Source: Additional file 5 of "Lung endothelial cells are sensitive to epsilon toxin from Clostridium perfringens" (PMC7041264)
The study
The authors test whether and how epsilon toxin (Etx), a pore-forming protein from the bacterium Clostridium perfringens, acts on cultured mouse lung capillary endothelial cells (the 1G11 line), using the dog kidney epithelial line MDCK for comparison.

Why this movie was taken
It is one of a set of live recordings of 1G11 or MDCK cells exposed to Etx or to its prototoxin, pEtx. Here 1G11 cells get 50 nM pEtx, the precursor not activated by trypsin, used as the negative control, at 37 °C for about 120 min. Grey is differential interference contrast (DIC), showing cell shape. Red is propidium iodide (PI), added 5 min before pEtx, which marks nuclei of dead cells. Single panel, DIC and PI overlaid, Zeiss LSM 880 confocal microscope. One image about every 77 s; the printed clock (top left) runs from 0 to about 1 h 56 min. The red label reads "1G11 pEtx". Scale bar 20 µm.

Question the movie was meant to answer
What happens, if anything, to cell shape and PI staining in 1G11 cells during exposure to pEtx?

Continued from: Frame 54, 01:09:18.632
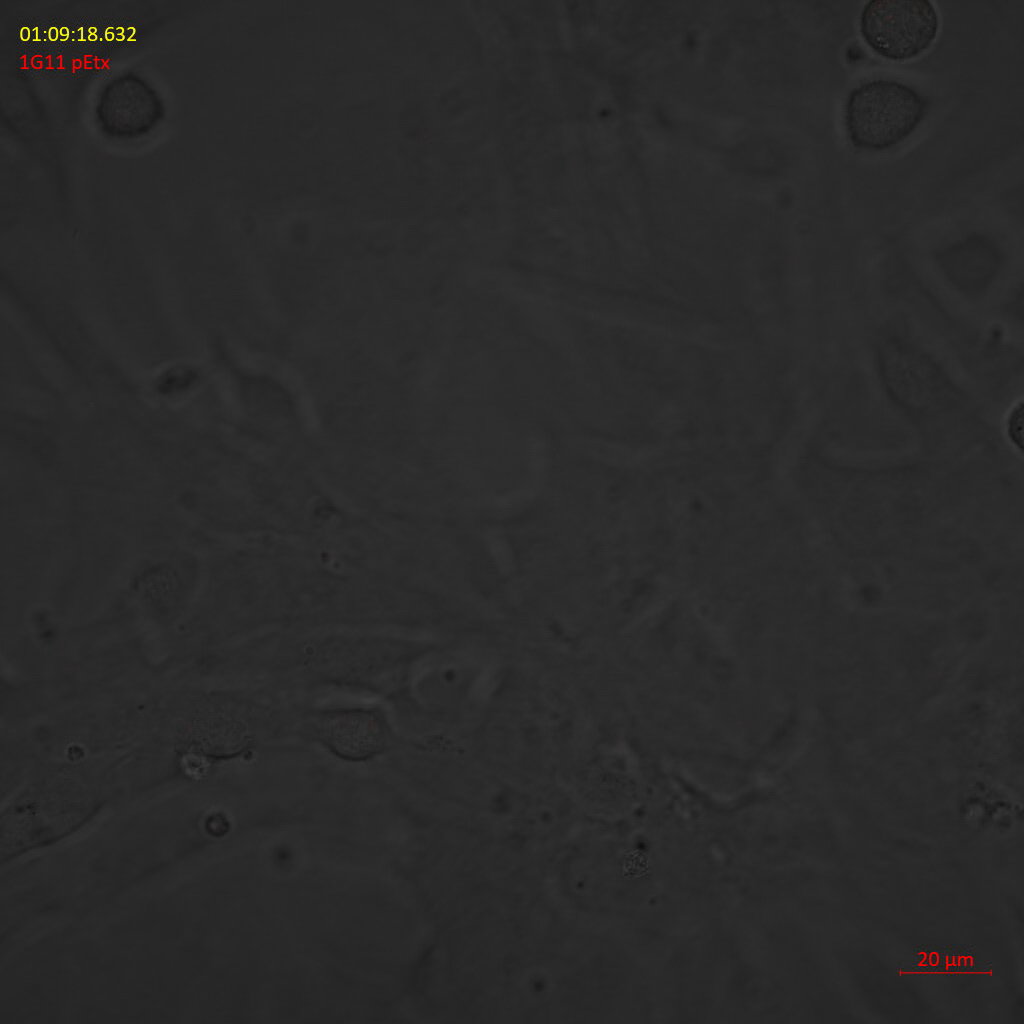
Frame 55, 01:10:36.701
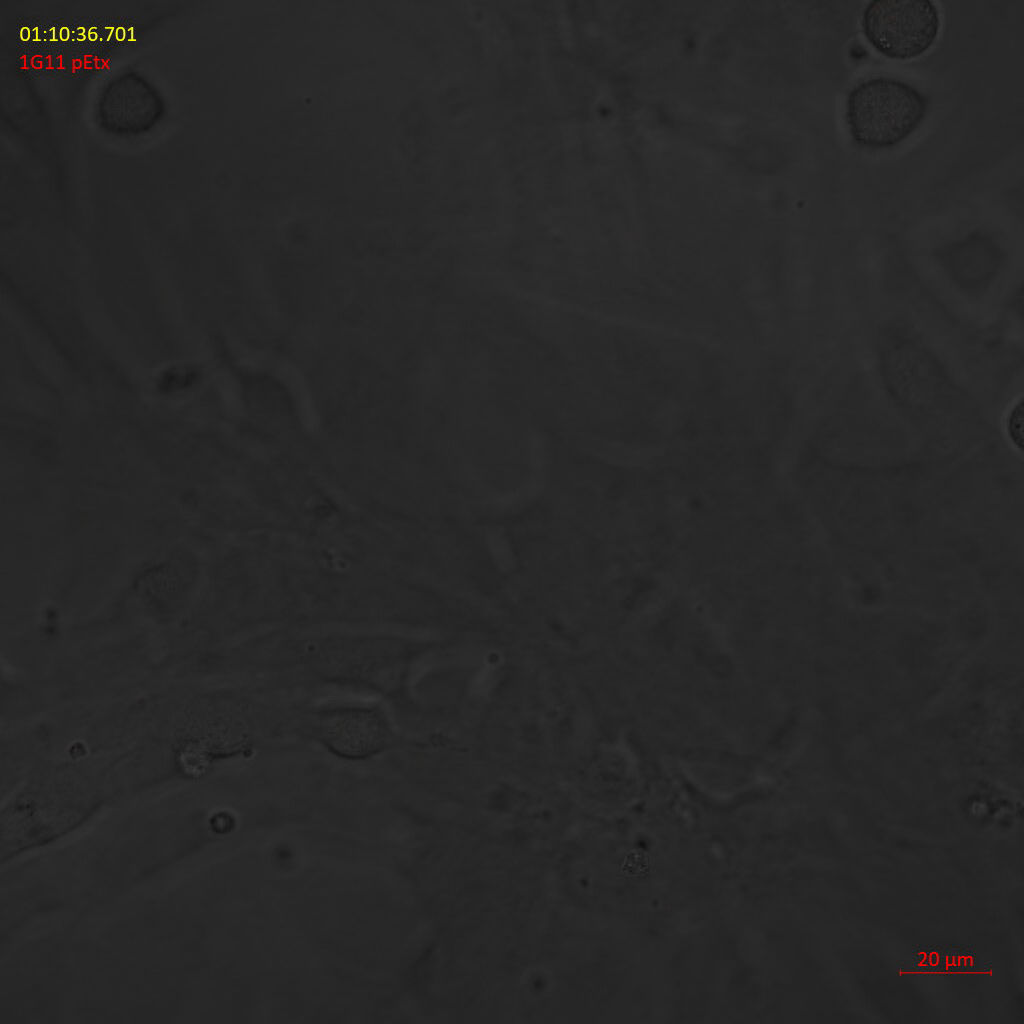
The endothelial cells show no new sign of membrane failure over these 78 seconds. The very faint PI specks in the granular bulge are no longer evident, while the weak, grainy signal over the uppermost rounded cell persists, slightly dimmer, without any nucleus filling. PI bound to DNA in a permeabilised cell should take nuclear shape and usually strengthen, so signal held in cytoplasmic granules remains the likelier explanation for that cell.

The rounded cells keep their size. The one at upper left looks slightly more peaked along its upper edge, probably a small shift in cortical tension or attachment, though one image cannot establish a trend. The bulge also keeps its width. In the flat sheet, long cell margins change contrast while staying in place, which a small focus shift could explain without cell movement. At 70 minutes, the precursor still produces neither the swelling nor the PI entry expected from lethal pores.

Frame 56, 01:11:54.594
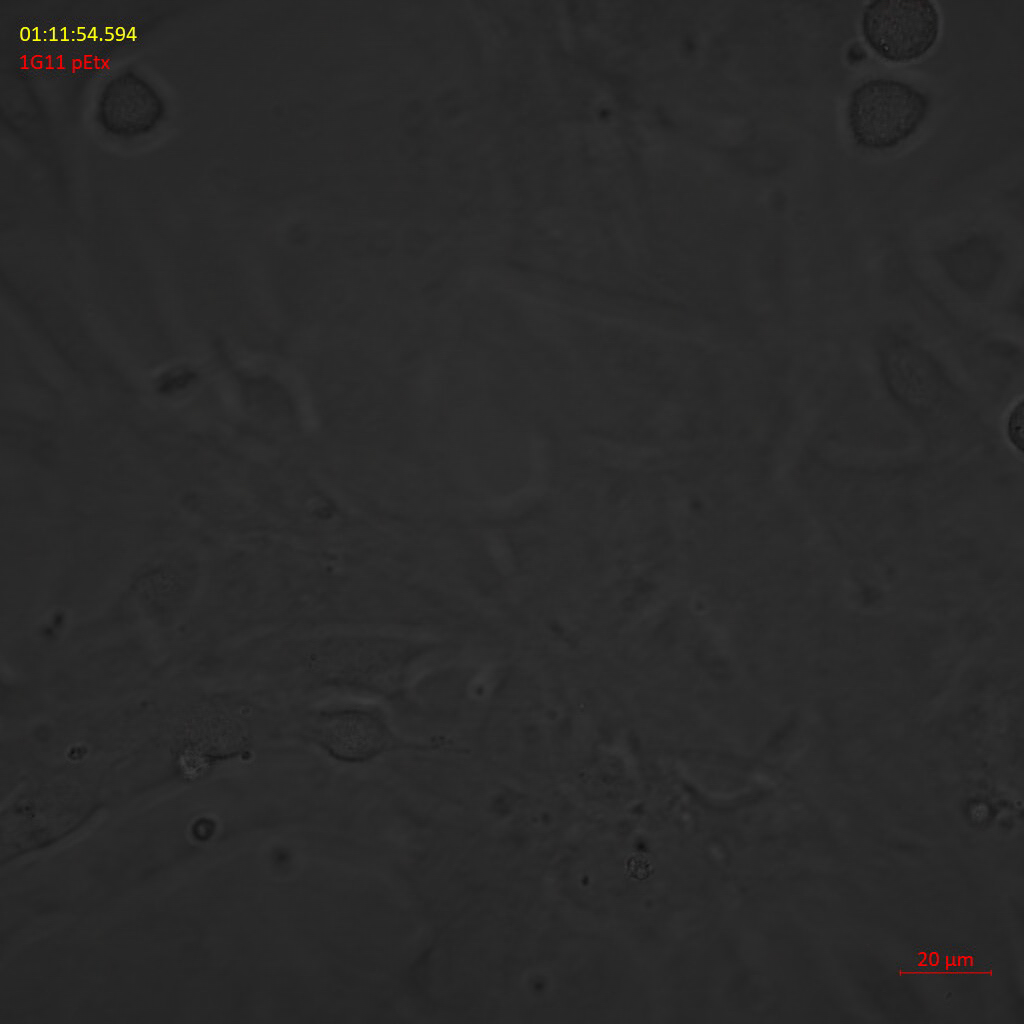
The endothelial cells keep their membrane barrier through another 78 seconds: no nucleus fills with PI, and neither the rounded cells nor the granular bulge enlarges. Lasting pores would let water follow ions into the cells, so their steady size argues against even slow swelling. The rounded cell at upper left keeps the slight peak along its upper edge, which makes a small pull from the cortex or an attachment more believable than a one-image fluctuation.

The sphere beside the flat cells, without clear PI signal, moves about 4 µm while nearby cell edges stay nearly put. It is therefore loosely held or free, which weakens the bleb reading further. A long margin in the flat sheet gains a dark companion line, and the granular flat cell at right, beside where the tapered pair lay, looks clearer. Because contrast shifts in several places without matching movement, focus probably explains these changes better than new contraction or detachment.

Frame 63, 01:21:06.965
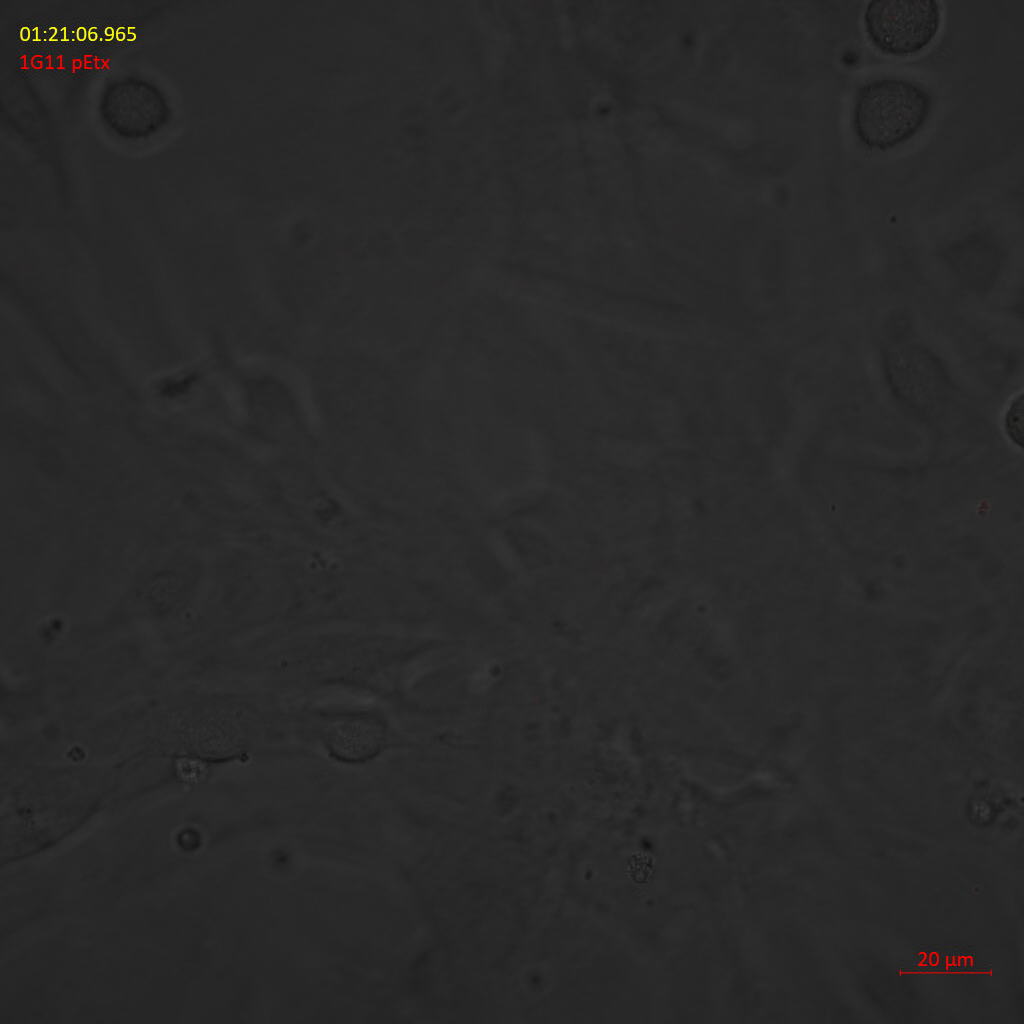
The endothelial cells keep their nuclei free of PI at 81 minutes, and their shape changes still look like shifting tension rather than swelling. The rounded cell at upper left loses its peak between about 76 and 78 minutes and becomes rounder, yet stays about 14 µm wide. A local attachment probably let go or cortical tension evened out; pore-driven water entry should have enlarged it. The granular bulge also draws in its tapered shoulders and looks rounder without widening, consistent with slight contraction, though focus may contribute.

In the flat sheet, a cluster of small granules, fainter in earlier images, sharpens from about 73 minutes and persists without growing. These could be vacuoles or settled particles, and give no sign of spreading blebs. The weak, grainy PI-channel signal over the uppermost rounded cell continues at a similar level, but no nucleus fills and the cell does not swell. A separate PI-positive speck of about 3 µm near the right edge is probably debris.

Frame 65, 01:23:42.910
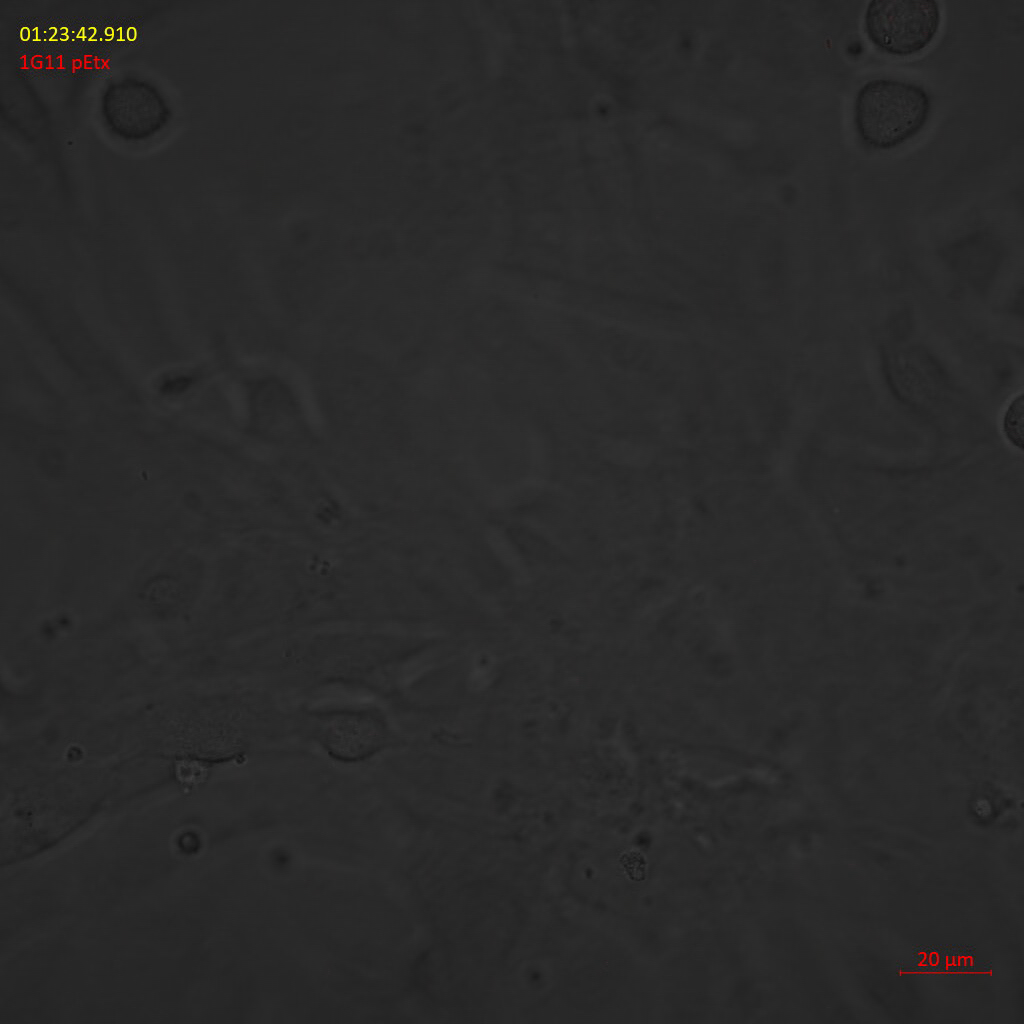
The endothelial cells stay sealed to PI and change little over these two and a half minutes. No nucleus fills, the rounded cells and the granular bulge hold their size, and no flat cell starts to bleb, so the precursor still causes no visible pore damage past 83 minutes.

The 3 µm PI-positive speck near the right edge is gone by the next image, which supports drifting debris, since PI bound inside a dead nucleus should remain in place. The weak signal over the uppermost rounded cell persists as scattered grains, without any nuclear signal following.

The clustered vesicles near the right edge look slightly more compact and smoother rather than larger. This weakens the idea of growing vacuoles or blebs, though a small focus change could alter their outline. In the flat sheet, a cluster of granules shifts by only about 1 µm, perhaps carried by slow cell movement or loosely attached to the surface.

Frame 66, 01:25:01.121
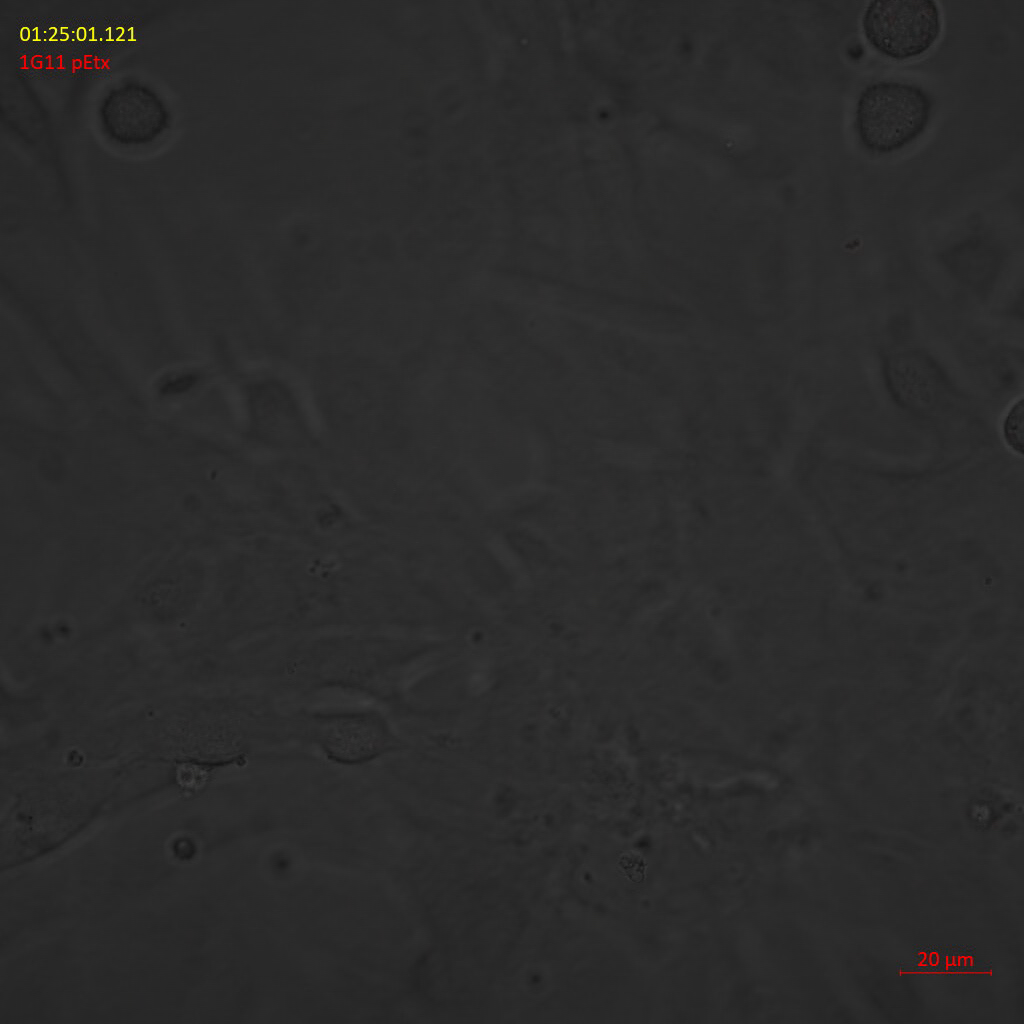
The endothelial cells remain sealed to PI at 85 minutes and show no convincing change over these 78 seconds. No nucleus fills, the rounded cells keep their diameters, and the granular bulge stays about 14 µm wide with the same sharp lower margin. The precursor therefore still shows no sign of the ion and water entry that lethal pores would cause.

Rounded cells, bulge, vesicles and the flat sheet all shift by less than 1 µm in the same direction, so slight stage drift explains this better than crawling.

The granular flat cell at right, beside where the tapered pair lay, shows a clearer body and outline. It does not enlarge, and contrast changes elsewhere too, so focus is more likely than rounding. The clustered vesicles near the right edge do not grow, again giving no sign of progressive blebbing.

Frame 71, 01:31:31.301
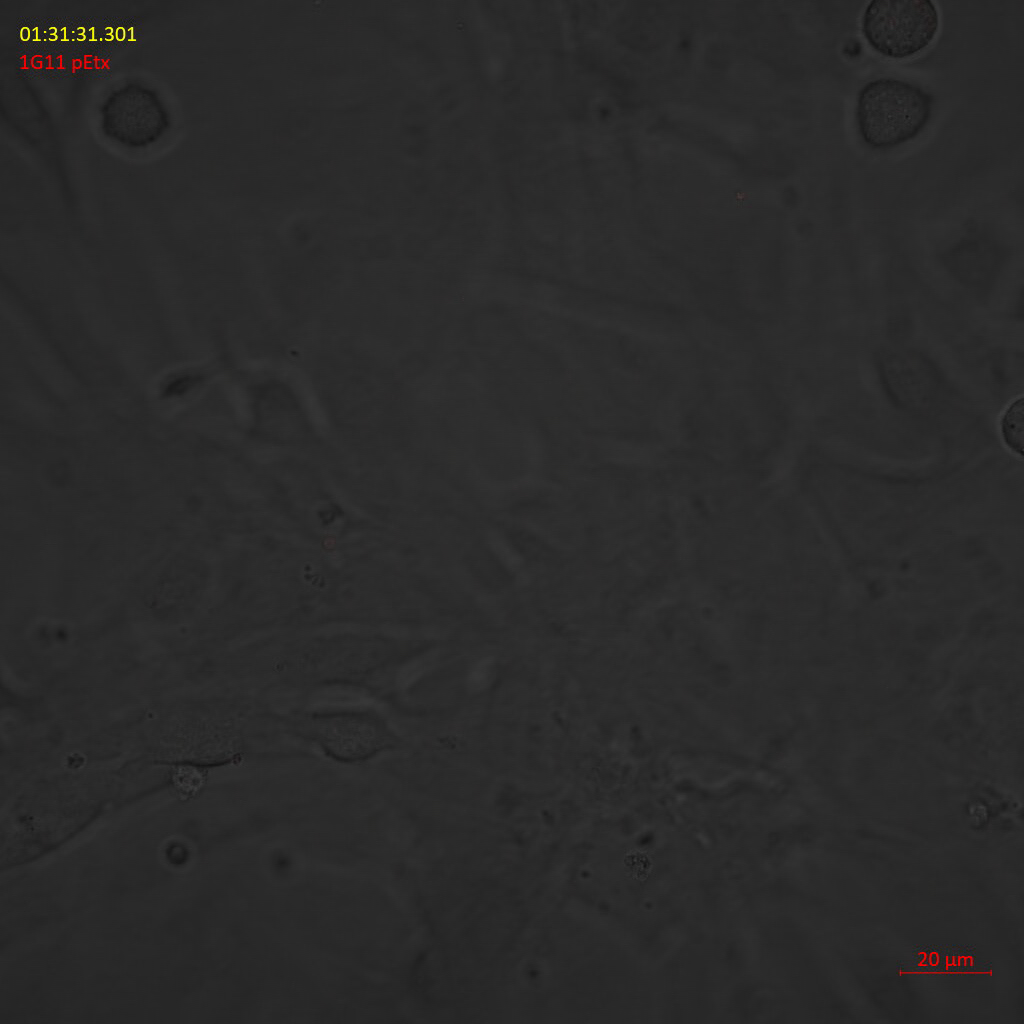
The endothelial cells remain sealed to PI at 91 minutes, with no nucleus filling and no rounded cell enlarging, so the precursor still shows no lethal pore activity. A particle about 3 µm wide seems to wander over the flat sheet toward the granule cluster, dark in some images, bright in another, and PI-positive as a ring in two, including the latest. This is probably one loose fragment moving through the confocal section rather than several dying cells, because its signal comes and goes and never builds into a nucleus.

The granule cluster keeps changing its arrangement, compact in some images and strung out in others, without growing. This favours small particles jostling on the surface or mobile vesicles over a fixed vacuole or spreading bleb.

The granular bulge keeps its lower margin but tapers slightly more at its sides, so its earlier rounding did not continue; small tension changes or focus could account for both. The granular flat cell at right fades again without moving, supporting focus as the cause of its changing clarity. The upper-right rounded triangle holds its shape, probably still tethered.

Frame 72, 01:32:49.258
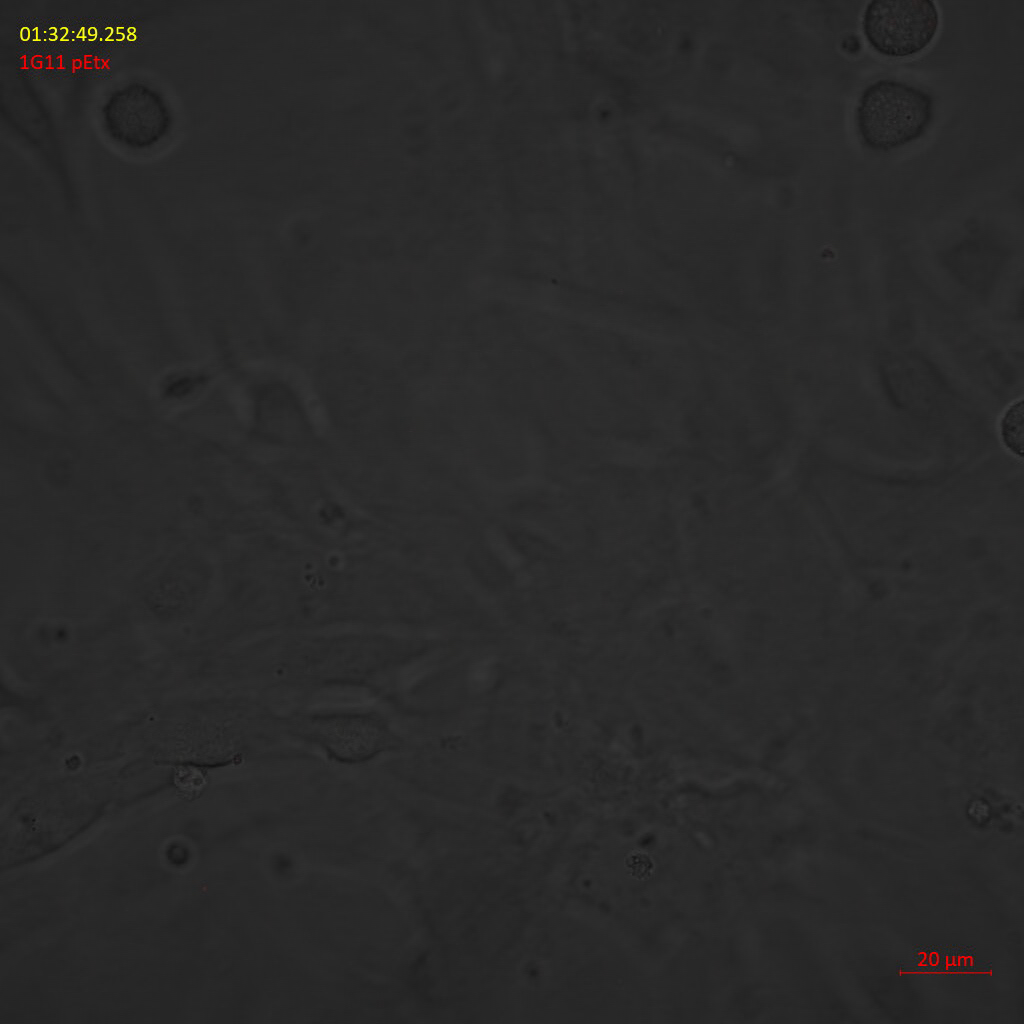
The endothelial cells remain sealed to PI at nearly 93 minutes and show no clear response to the precursor over these 78 seconds. No nucleus fills, the rounded cells keep their diameters, and the granular bulge holds its width and sharp lower margin, so there is still no sign of the ion and water entry that lethal pores would allow. Rounded cells and bulge shift together by about half a micrometre, again more like stage drift than crawling.

The PI-positive speck near the granule cluster is gone, and a PI-negative sphere of about 2 µm now lies roughly 3 µm from its former place. It could be the same particle after moving or a separate fragment. No cell edge there swells, so a bleb is less likely. Other faint PI specks appear at new sites away from any nuclear outline, as drifting debris would. The upper-right rounded triangle looks slightly blunter without enlarging, perhaps a small tension change, but one image cannot establish it.

